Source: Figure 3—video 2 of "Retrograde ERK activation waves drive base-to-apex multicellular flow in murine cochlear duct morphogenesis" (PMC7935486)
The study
The authors use live imaging of cultured mouse cochleae, a FRET biosensor, inhibitors and mathematical modelling to ask how cell behaviour and ERK kinase activity relate to the elongation, bending and coiling of the cochlear duct.

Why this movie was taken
It is part of the basic description of untreated ducts. A cochlea dissected at embryonic day 12.5, from a transgenic mouse expressing an ERK FRET biosensor ubiquitously (described as cytosolic), is cultured as an explant with the capsule above the apex tip partly removed, and filmed by two-photon microscopy. Both panels show the floor plane of the duct. Left, "ERK activity": colour is the FRET/CFP ratio, a readout of ERK activity, and brightness is FRET-channel intensity; no colour key is printed. Right, "Tissue flow": arrows over a grey image are velocities from particle image velocimetry (windows about 25 µm, 4–5 cells); arrow colour is speed, also without a key. One frame every 12 min, clock 0 to 1200 min. Scale bars 100 µm. Apex and base are not labelled.

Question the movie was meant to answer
How do ERK activity and tissue movement vary in space and time in the floor plane as the duct grows, and are the two related?

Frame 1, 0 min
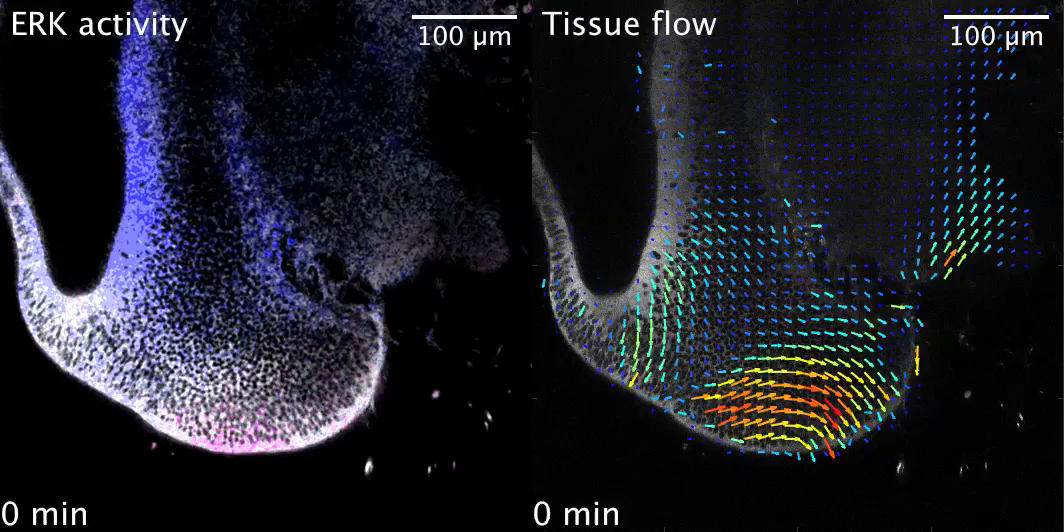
The mouse cochlear duct is an epithelial tube that, at embryonic day 12.5, is still lengthening and bending into a coil. Its wall is a pseudostratified epithelium of crowded, dividing progenitors, surrounded by mesenchyme. From other work, FGF signalling helps set cochlear length (PMC4434254), and ERK, a kinase downstream of FGF and other receptors, can alter contractility and movement as well as growth (PMC9573968). The experiment asks whether ERK activity in the floor is patterned in space and time, and whether cell movement follows it.

The plane grazes the floor at the rounded free end, the apex, and cuts into the dark, fluid-filled lumen toward the base. The lumen is flanked by a thin lateral wall and a thick medial wall; where lateral wall meets floor I call the neck. ERK activity, read from the biosensor's ratio, is highest along the apex's lateral margin and lowest in the medial wall. A companion 3D movie marks its activity peaks at the same end of the scale, supporting that reading. Cells lining the lumen at the neck also show a weak, separate rise.

Cells inside the apex move fastest, in a curved stream toward the tip, while the medial wall is nearly still. Such local differences argue against simple drift. One time point cannot link ERK to flow.

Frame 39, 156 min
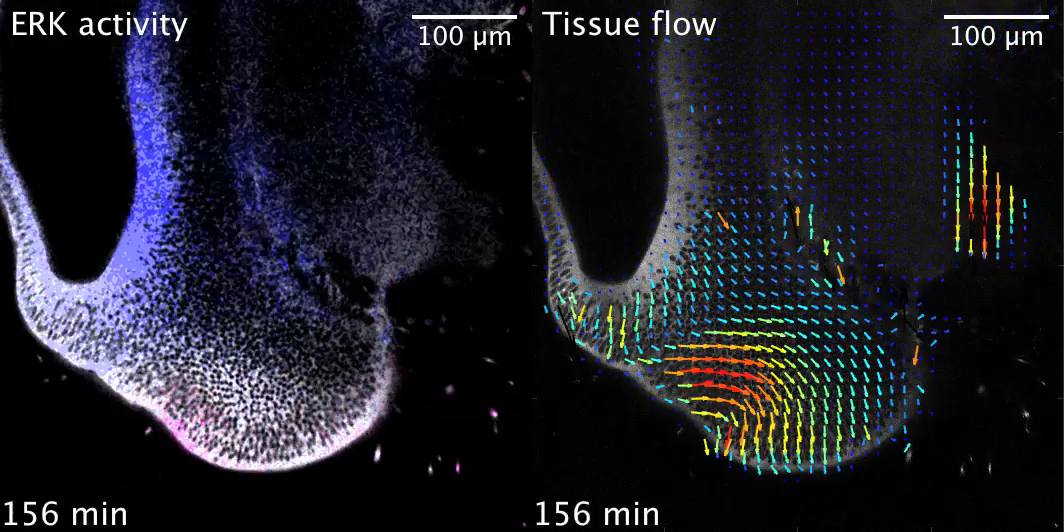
The ERK-active state is moving through the floor epithelium toward the base while the cells move the other way, toward the apex. The high-ratio patch shifts about 65 µm along the lateral margin, from the middle of the rounded end toward the neck, and the cells it leaves behind return to an intermediate ratio. The fastest flow along the margin keeps level with the patch or slightly ahead of it, on the base side; behind it, the stream turns outward into the tip, which bulges as a shoulder forms beside the patch. Cell transport therefore cannot explain the patch's movement: successive cells are probably switching ERK on, then off, perhaps by relay between neighbours.

At the neck, the weak rise in the lumen lining fades and the lumen edge draws back about 10 µm, perhaps the end of an earlier pulse. ERK might drive the flow by changing contractility, but cell deformation might equally trigger ERK, and tissue rising or sinking through the plane could contribute. The medial wall stays low in ratio and only drifts, at under 0.1 µm/min. The sudden fast arrows over dim tissue outside the duct are probably tracking errors.

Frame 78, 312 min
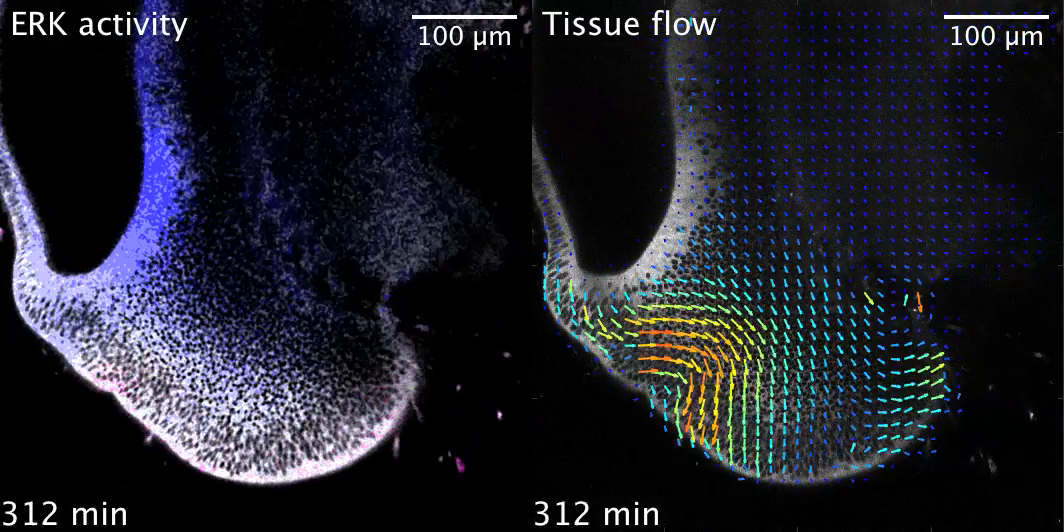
The ERK-active state keeps travelling through the floor toward the base, now weaker and more spread out, so the relay looks sustained rather than a single switch. Its high-ratio patch shifts a further 70 µm or so along the lateral margin, averaging a little under 0.5 µm/min, and the fast-flow zone and the shoulder of the bulge shift with it. Cells in that zone still stream toward the apex and then turn outward, opposite to the ERK wave.

Behind the wave, the ratio falls inside the rounded end. ERK is probably switching off there, but cells with a lower ratio carried in by the flow could contribute.

The tip enlarges as its cells arrive: its far side extends about 23 µm, while the medial wall drifts the same way by only about 6 µm. Late in the interval, from about 290 min, the far rim begins a separate outward flow with at most a faint ratio rise, perhaps a second active site. The repeated pairing strengthens the link between ERK and flow, but still not which drives which.

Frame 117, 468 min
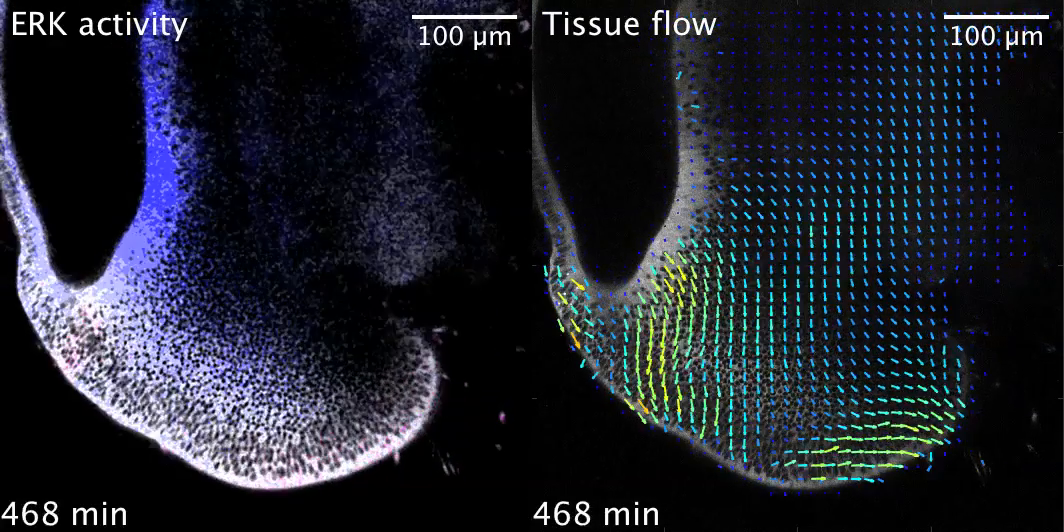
The first ERK wave reaches the neck and turns inward toward the lumen, while a second flow starts at the far rim. The high-ratio patch becomes compact again around 370–440 min before dimming, so its earlier spread was not steady decay. It moves about 50 µm toward the base, at roughly 0.3 µm/min, then spreads from the neck's outer edge to the cells lining the lumen by 468 min. Fast flow comes with it, recruiting cells in the neck and the adjoining medial wall. They stream outward, now more slowly, and the lumen edge is drawn outward by about 8 µm.

At the far rim, the flow strengthens and shifts along the lateral margin toward the middle while its cells stream the opposite way, and the far side extends about 20 µm. The ratio beneath this flow barely changes, so here movement shows before any clear ERK rise. It still suggests repeated activity, with the tip fed by successive flows.

The counter-flow again argues against ERK-active cells simply being carried along. ERK could trigger contraction, or stretch could trigger ERK; a flow that appears ahead of a clear ERK rise favours the second a little.

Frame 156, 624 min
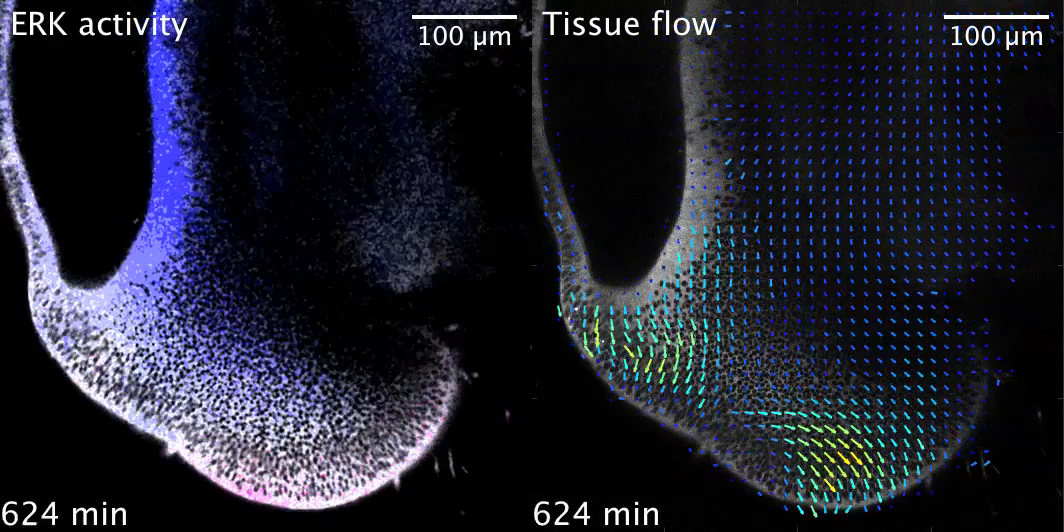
A second ERK wave now becomes the main activity as the first ends. The first wave's raised ratio settles in the cells lining the lumen at about 500–540 min and fades by about 610 min. The lumen edge is pulled to a point around 510 min, then relaxes about 5 µm. Neck cells still stream outward at 624 min with their ratio low, so motion outlasts this pulse, or a new one is beginning: a few cells on the neck's outer edge show a slight rise late on.

The second high-ratio patch becomes clear on the lateral margin at about 530–540 min and shifts some 50 µm toward the base by 624 min. Cells there were already streaming toward the tip by 468 min, and that stream nears its top speed, about 0.33 µm/min, while the ratio is still climbing. Here movement rises up to an hour before ERK, which fits stretch or pulling helping to switch it on. The stream then turns outward on its apical side, where the margin bulges about 20 µm, leaving a shoulder as in the first wave. The inner floor keeps a low ratio.

The far side advances about 23 µm. Repeated waves probably supply the tip with cells.

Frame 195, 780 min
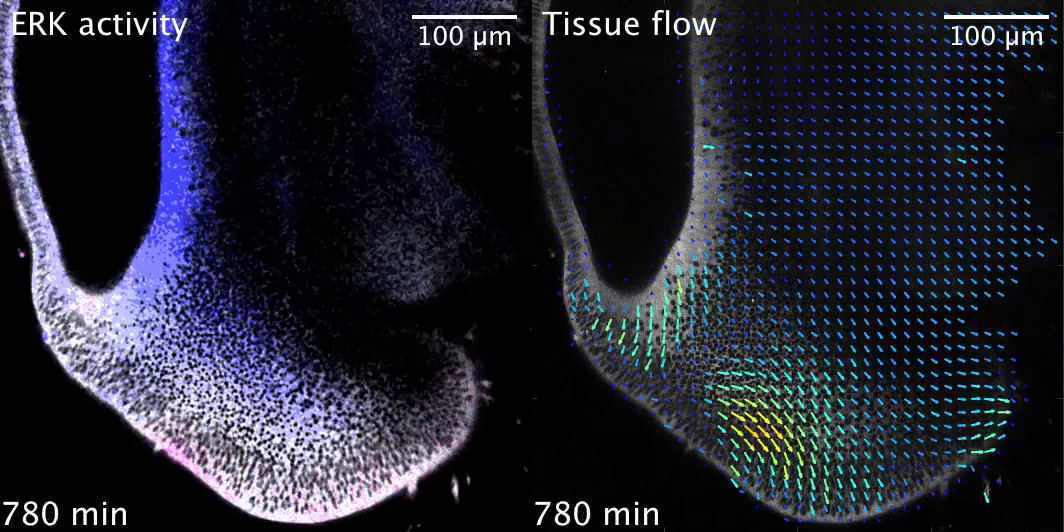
The second ERK wave now travels along the lateral margin toward the base, repeating the path of the first. Its high-ratio patch moves roughly 80 µm, near 0.5 µm/min, and the fast flow along the margin stays level with it, at 0.30–0.35 µm/min, while its cells still stream the opposite way, toward the tip and then outward. Repetition in the same tissue favours a relay that recovers and can fire again.

A weaker pulse runs ahead of it through the neck. The ratio rises on the neck's outer edge at about 640–670 min, then moves inward and reaches the cells lining the lumen by 720–780 min, as the lumen edge is pulled about 5 µm outward and sharpens and neck cells keep streaming outward. The neck therefore responded twice, first to the earlier strong wave and now to this small one, ending in the lumen lining both times. The neck flow that outlasted the first wave probably belongs partly to this pulse.

At the far rim, ratio and outward flow rise together, from about 700 min, so neither clearly leads. The whole explant also drifts steadily, at about 0.07 µm/min, which accounts for roughly 7 µm of the rim's 20 µm advance.

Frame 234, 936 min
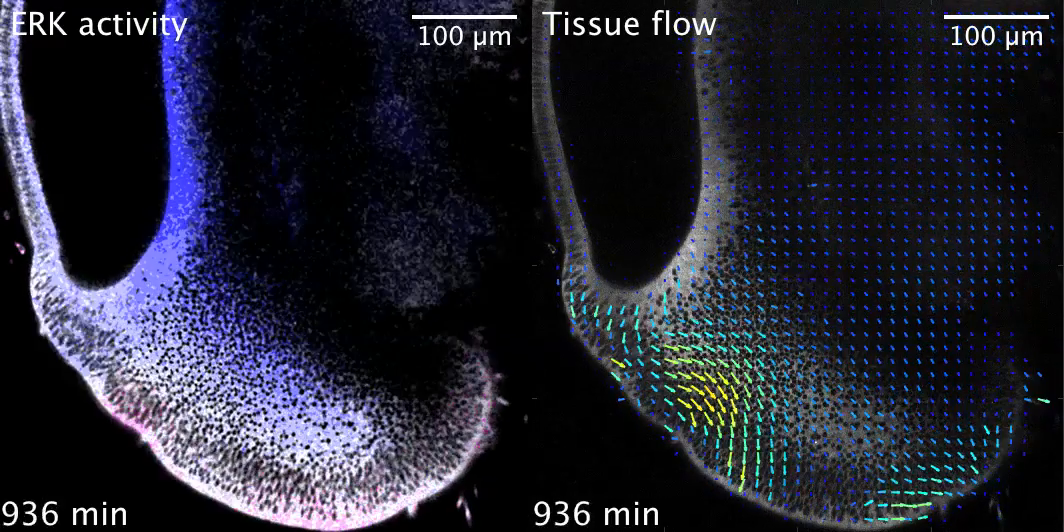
The second ERK wave nears the neck while a third flow follows it from the far rim. The second high-ratio patch moves about 65 µm toward the base (roughly 0.4 µm/min). The flow along the margin keeps pace with it, while cells still stream toward the apex and turn outward into the tip behind the patch. The margin folds into a shoulder beside the patch, as in the first wave.

Behind it, the far rim's flow moves along the margin toward the middle, with a weak, patchy ratio rise, as the far side advances about 15 µm. Roughly half of that is drift, which continues at about 0.08–0.09 µm/min until about 940 min, but drift cannot explain a flow zone that shifts along the margin. From about 830 min the outermost tip cells leave the field, so any ERK rise there is partly unseen.

At the neck, the weak pulse ends: the lumen lining's ratio falls between about 800 and 900 min and neck flow nearly stops by 852 min, then flow returns as the second wave approaches. The lumen edge widens and draws back about 3 µm, perhaps as tension relaxes. ERK and motion rise and fall together here, but this does not show which leads.

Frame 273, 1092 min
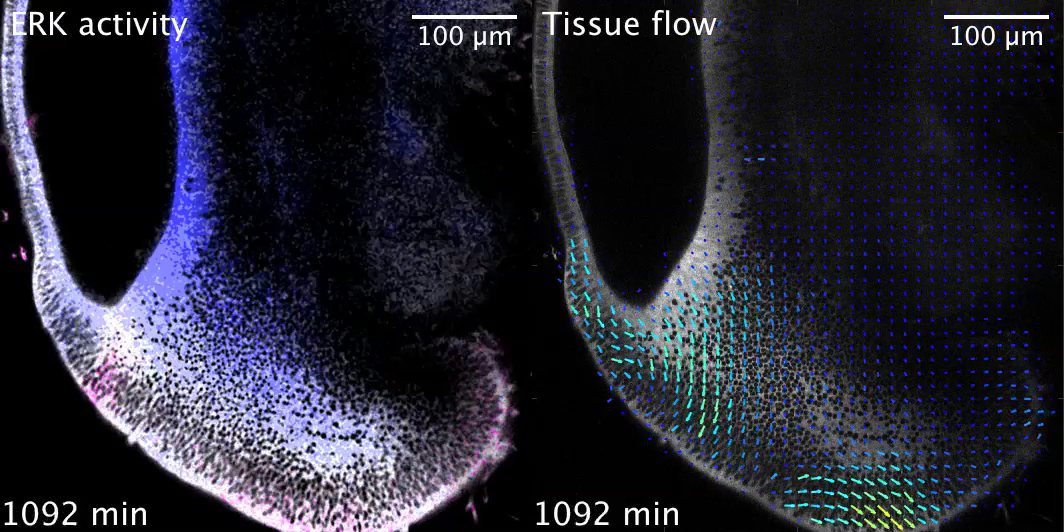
The second ERK wave now crosses the neck and turns inward toward the lumen, as the first did. Its high-ratio patch moves about 45 µm toward the base (near 0.3 µm/min), then the raised ratio spreads inward and is reaching the lumen lining by 1092 min. Neck cells stream outward and the lumen edge narrows to a point, drawn outward by about 15 µm, while the lateral margin's shoulder smooths out. Flow later recruits cells at the base of the lateral wall, as in the first wave. This is a local pull on the neck; it does not by itself show the whole duct bending.

The lumen edge begins to sharpen around 1020–1040 min, before its lining shows the high ratio. Those cells may therefore be pulled by ERK-active neighbours, with stretch then raising their own ERK; the movie cannot test this.

The third flow is now clearer: it strengthens, peaking near 1068 min, beside a modest ratio rise, again carrying cells toward the far side. Much of the lateral margin beneath it lies outside the field, so the ERK rise is probably underestimated. The far rim's ratio rises markedly from about 1050 min with little flow, perhaps starting a fourth cycle.

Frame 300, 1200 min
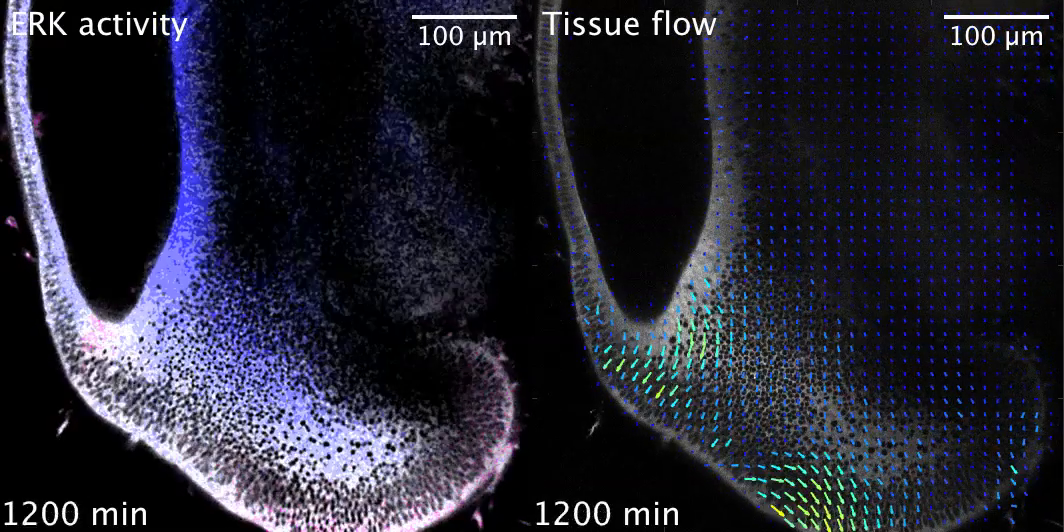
The second ERK wave ends its run in this plane at the lumen lining. Cells on the neck's outer edge lose their high ratio by about 1164–1200 min, while those lining the lumen, already raised at 1092 min, climb until about 1150 min and hold the rise to the end. Flow from the lateral wall fades, but neck cells still stream outward at 1200 min. The lumen edge is drawn outward another 12 µm or so and its point rounds off. The two earlier neck pulses also finished in this lining, then faded, so this is probably the wave's usual last stop; recording ends before it could fade.

The third flow zone shifts some tens of µm along the lateral margin toward the base, its cells again moving toward the far side and outward. Its ratio rise looks modest, but the outermost cells there lie beyond the field, so a weaker ERK wave cannot be inferred. The far rim's raised ratio gains only brief flow, around 1128–1140 min, then weakens partly; a fourth cycle remains unproven.

Overall, ERK waves and opposing cell flows recur together, level with each other along the margin, with cells arriving as the tip enlarges; causation needs the inhibitors.

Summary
The cochlear floor behaves like an excitable epithelium. ERK activity, a high FRET/CFP ratio, passes from cell to cell along the lateral margin toward the base while cells stream toward the apex and turn outward. At 0 min a first wave sits mid-margin; it reaches the neck, turns inward to the cells lining the lumen at about 500–540 min and fades. A second appears mid-margin by about 540 min, nears the neck at 936 min and ends in the lumen lining by 1200 min. A weaker pulse crosses only the neck at about 640–800 min. A third, clearer in flow than in ERK, follows from about 850–940 min. Waves travel at 0.3–0.5 µm/min.

The tip enlarges: its far rim advances about 120 µm, roughly 75 µm more than the medial wall drifts. The lumen edge is pulled outward and sharpens as each pulse arrives, relaxes after the earlier ones, and ends about 20 µm further out, mostly after 936 min. That edge is the lumen's outline in one plane, so it does not measure duct bending. The medial wall stays slow with a low ratio. Work from the same group reports that lateral ERK waves supply cells to the apex, while bending force resides mainly in the medial epithelium (PMC8652271).

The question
The movie answers this partly. ERK activity and flow both vary strongly along the floor: high and fast near the apex's lateral margin, low and slow in the medial wall. Both travel toward the base while cells move the opposite way, so transport cannot explain the wave. The frames at 0, 624 and 936 min show this best; 312 min shows the pairing with a weak, diffuse ratio. Two strong waves and one weak pulse make coincidence unlikely. The third wave tests the link poorly, because much of its margin leaves the field.

Cause is not answered. One untreated explant, no colour key and one optical plane cannot separate ERK-driven contraction from stretch-driven ERK or movement through the plane.

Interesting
1. Along the margin, flow toward the tip peaks with the ERK patch, within about 10 µm, and at a fixed spot peaks together with ERK or up to an hour earlier. Total speed peaks about 30 µm behind because the outward turn trails by 45–75 µm. Tissue therefore stretches along the margin ahead of the patch, and shortens at or behind it. This order matches cultured kidney epithelium, where stretch precedes ERK and contraction follows (PMC9573968). Confidence is moderate, given coarse velocity windows and changing geometry. Test: measure strain and ERK in tracked cells; activate ERK locally with light.

2. Flow recurs mid-margin near 0, 600 and 1200 min, suggesting a cycle near 10 h set by ERK recovery or tissue mechanics. The neck's extra weak pulse shows the rhythm is not uniform along the duct. Confidence is moderate for recurrence, low for a fixed period. Test: film longer in several ducts; wash an ERK-pathway inhibitor in and out, and see whether timing resets.

3. Each pulse followed through the neck ends in the lumen lining, which is raised at about 500–540, 720–790 and from 1090 min. The wave may stop there, or may leave the plane along the curved lateral wall. Confidence is moderate for the pattern, low for the cause. Test: image ERK in 3D across the neck, and laser-cut the neck to see whether releasing tension blocks the lining's response.

